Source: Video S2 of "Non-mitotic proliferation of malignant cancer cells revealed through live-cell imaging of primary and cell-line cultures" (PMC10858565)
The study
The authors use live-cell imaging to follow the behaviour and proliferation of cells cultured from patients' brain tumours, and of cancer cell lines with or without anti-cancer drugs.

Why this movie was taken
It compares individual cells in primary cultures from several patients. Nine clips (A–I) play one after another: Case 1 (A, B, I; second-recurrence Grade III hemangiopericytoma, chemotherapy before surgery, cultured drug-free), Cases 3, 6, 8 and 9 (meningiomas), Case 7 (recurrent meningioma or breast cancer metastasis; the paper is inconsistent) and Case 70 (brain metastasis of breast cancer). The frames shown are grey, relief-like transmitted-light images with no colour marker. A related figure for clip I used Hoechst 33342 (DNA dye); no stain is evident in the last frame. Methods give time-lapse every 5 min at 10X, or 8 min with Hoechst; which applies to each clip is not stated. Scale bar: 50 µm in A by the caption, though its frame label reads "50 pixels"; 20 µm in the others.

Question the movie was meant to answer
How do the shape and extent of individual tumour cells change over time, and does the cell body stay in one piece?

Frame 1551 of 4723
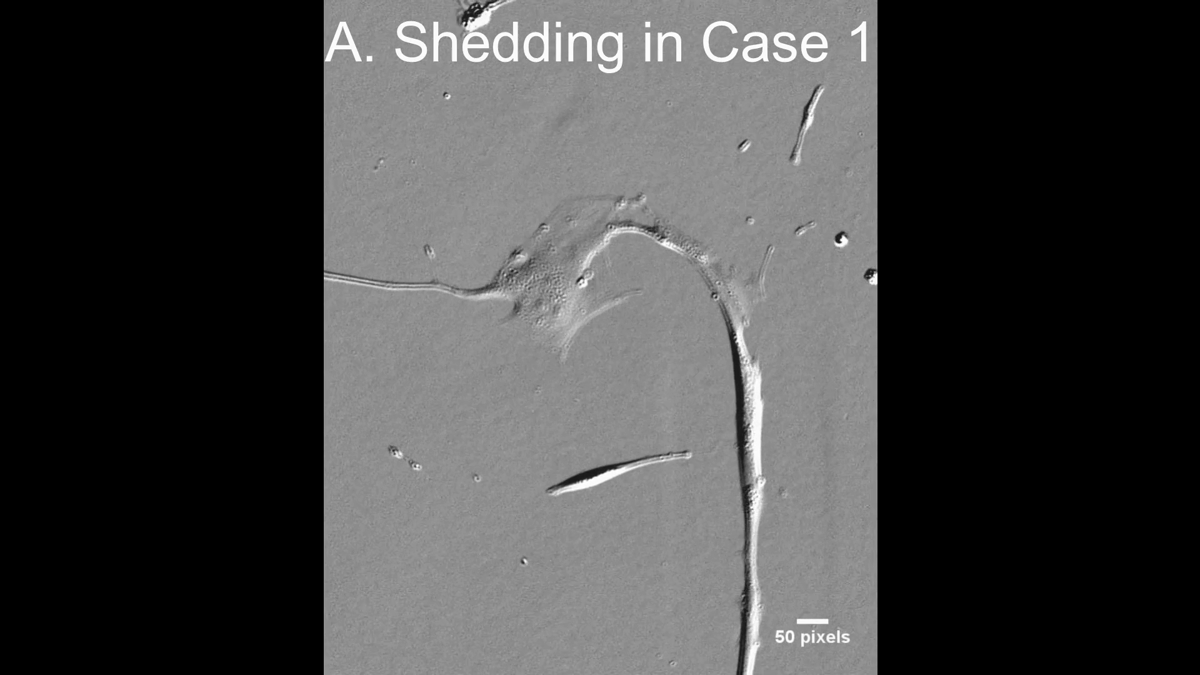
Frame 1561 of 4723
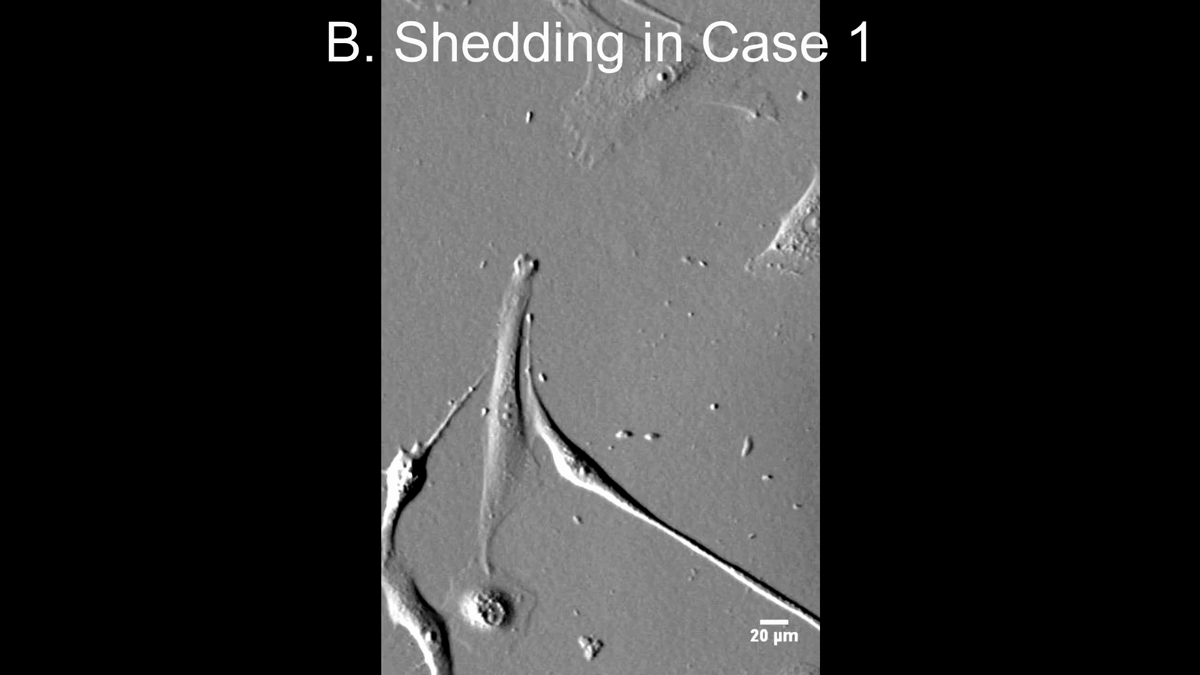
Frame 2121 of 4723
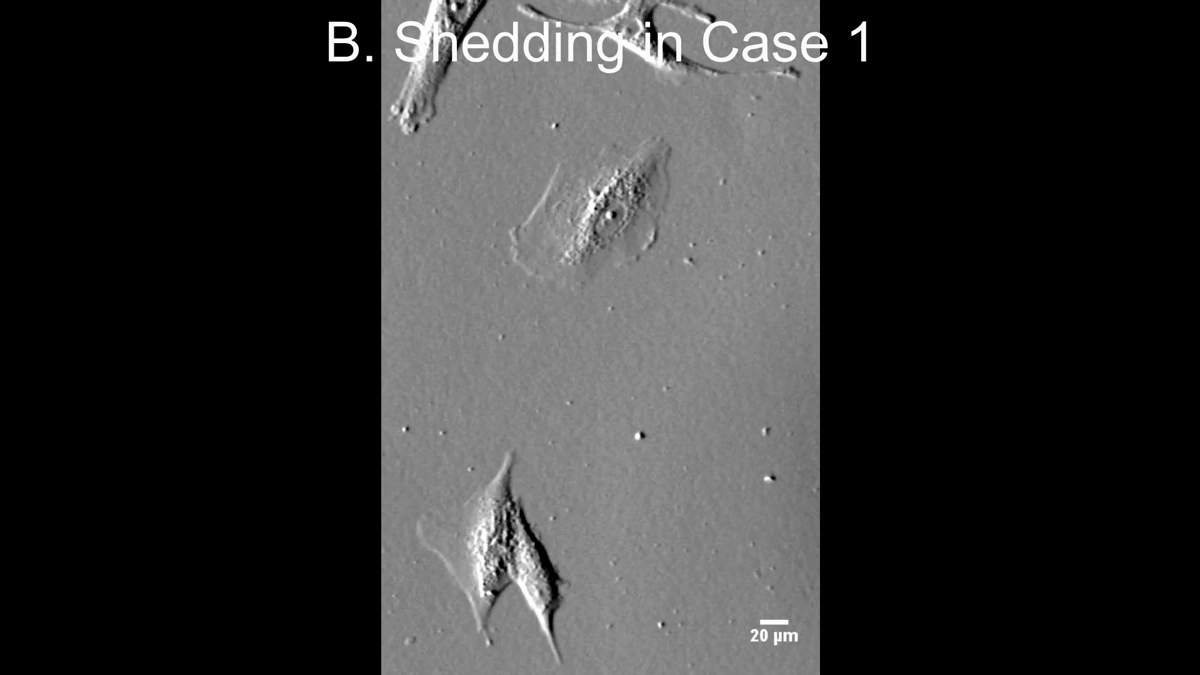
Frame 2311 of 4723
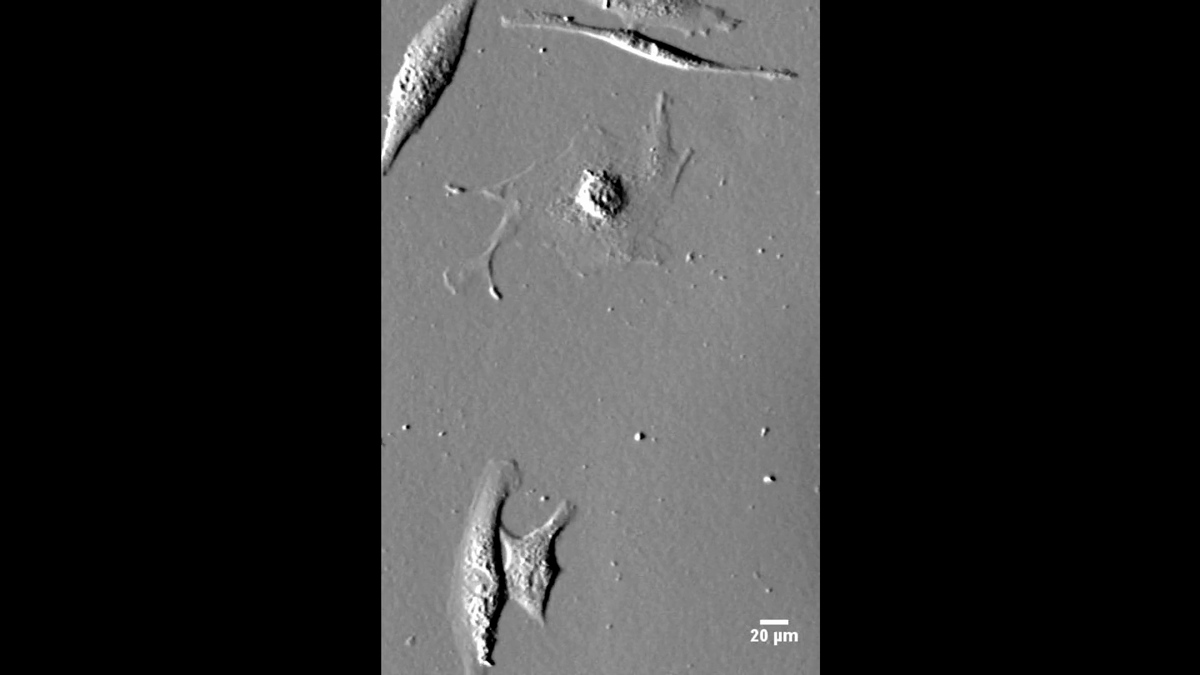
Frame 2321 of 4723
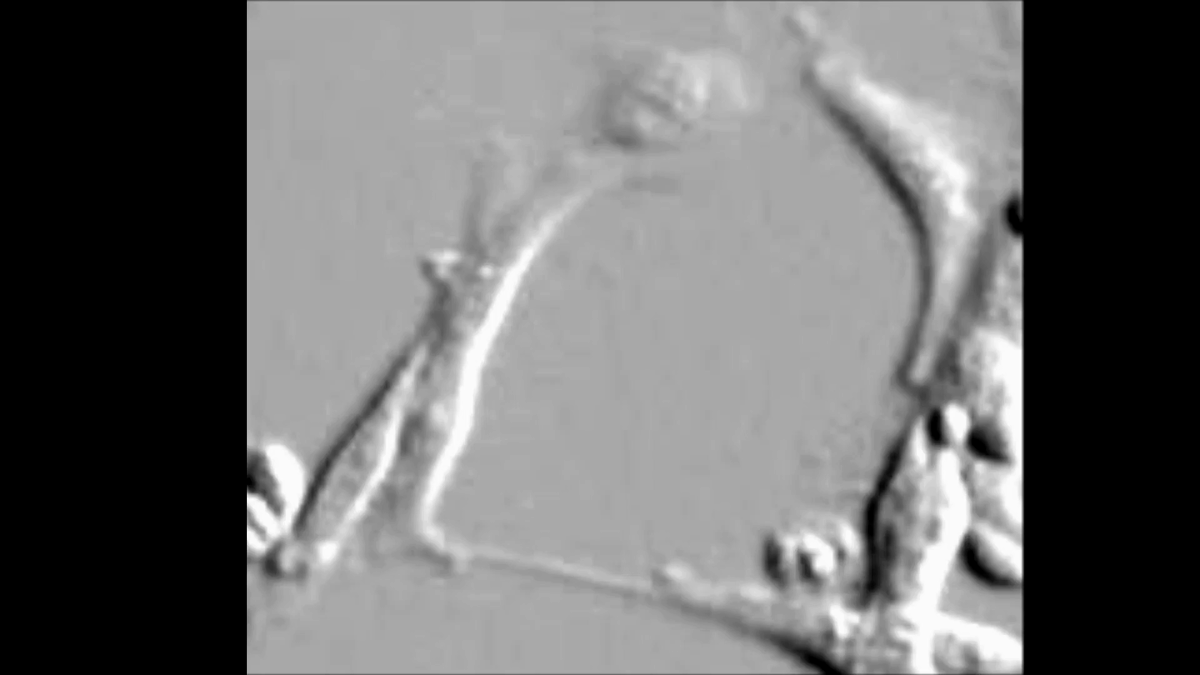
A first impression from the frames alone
Shed process tip meets a neighbour's process and is gone from the substrate afterwards. Seen: the lower cell's branched tip loses its thread and lies alone. Near 1899 the upper cell's process points straight at it. By 2026 that process ends in a dense knob, and by 2121 the upper cell has spread with no piece left behind. Inference: the neighbour attached to the piece and drew it in, so loss by one tumour cell may be gain by another. The process heads for the piece, but two cells sharing an old track would look the same. Adhesion, fusion and engulfment cannot be separated.

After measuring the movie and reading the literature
A neighbour tumour cell collects a shed piece
In one event, a piece that broke off a cultured tumour cell was met by a neighbouring cell's arm and carried off as the arm pulled back; the source paper already shows and describes this event.

First, what could not be tested: the movie has no label in clip B, so whether donor material enters the recipient is unknown. A test of whether the neighbour aimed at the piece came out against it.

The event itself is real, once (1 donor, 1 recipient). In clip B the lower spindle cell retracts from a branched tip. At frame 1889 the tip hangs on a visible thread; at 1897 the relief between piece and donor is at background. At 1905 the piece has rounded up with background on both sides. The same profile detects the thread at 1889, so the gap is a meaningful negative. There is no drift or splice.

By 1913 the neighbour's process is continuous with a dense knob within about 2 px of the piece's position. From 1961 the dense end retracts and is drawn into the flat upper cell by about 2073-2081, leaving nothing behind. Contact, co-retraction and disappearance are seen. Incorporation is inferred: a piece carried outside, one engulfed and one fused look alike here, and the relief signal cannot follow donor mass.

Attraction to the piece is not supported. The process's last segment points at the piece in 1 of 3 frames, and by 1937 the process lies mostly within 5 px of the line the donor's own process held at 1673. At 1945 it runs past the piece to the level of the donor's tip. A shared track explains the direction better.

It does not repeat clearly. Of three fragments followed while touching a neighbour, only this one was carried off and lost from view. The A549 fragment rounds up and leaves, and the clip G fragment stays visible beside two cells in turn. Clip A's rod and clip I's piece simply persist with no neighbour reaching them. So loss by one cell becoming gain by another is not a general statement these movies support.

The source paper already reports the event. The text says that some shed fragments 'became engulfed by other cells', and the legend says that 'the other cell extends itself to incorporate the shed portion'; Fig. 3B circles this piece at 1215 and 1275 minutes. Fig. 4 counts shedding and cannibalism, not acquisition, and the Fig. 8 scheme draws only the shed part. The Hoechst-positive shed piece in Fig. 3D belongs to another cell. The nearest other result I opened is a review of migrasomes, smaller bodies left by migrating cells and taken up by others. As a new finding it scores low; what remains is the caution about guidance and uptake.

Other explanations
1. Shared track with chance contact, for the direction of extension (about 80%). For: recipient and earlier donor lines mostly within 5 px; terminal segment not aimed at the piece at 1897 and 1905; overshoot. Against: 1889 points at it. This explains guidance, not the capture.
2. The knob is the recipient's own bulge and the piece floated off unseen (about 12%). For: retracting processes thicken anyway, other beads form, every 8th frame only. Against: knob at the piece's exact position.
3. Never severed, thread below resolution (about 5%). Against: background profile at 1897-1921 with the thread detected at 1889.
4. Piece returned to its donor (about 3%). Against: gap from 1905 to 1921. For: at 1945 the process passes beside the donor tip, so brief exchange is not fully excluded.
5. Splice, drift or focus artefact (<1%). Against: checks.

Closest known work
Nearest opened: PMC10858565 (source, passages and figures): the same event, called acquisition or engulfment. What is left as new: only the caution that the process followed the donor's old line and that uptake is unproven.
PMC9023195 (opened, passages): review; migrasomes left on retraction fibres are taken up by surrounding cells. Same logic; differs in size (0.5-3 um vesicles against a process fragment) and mechanism.
Not opened, abstracts only: PMC7956485, PMC12575305, PMC6781437, trogocytosis, by direct contact, whereas here the piece was free first; PMC10669708, senescent cancer cells engulfing whole neighbours.

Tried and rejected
Attraction test: angle of terminal segment against bearing to the piece; agrees at 1 of 3 frames.
Mass conservation: window relief rises from about 29,800 (1905) to 47,300 (1921) and 65,900 (1929), then drops to 25,600 (1945), because recipient material passes through the window; cannot measure uptake.
A549 S7B: fragment lies against a neighbour, rounds up and moves off. Clip G: a spindle fragment touches one cell for many sampled frames, then a round cell, and stays visible to 3793-3801.
Clips A, H, I: clip A's rod and clip I's piece persist with no neighbour reaching them; H's rod persists, but its separation is unclear. Clips C-F: crowded or no clear isolated piece. S3: sampled, none seen.

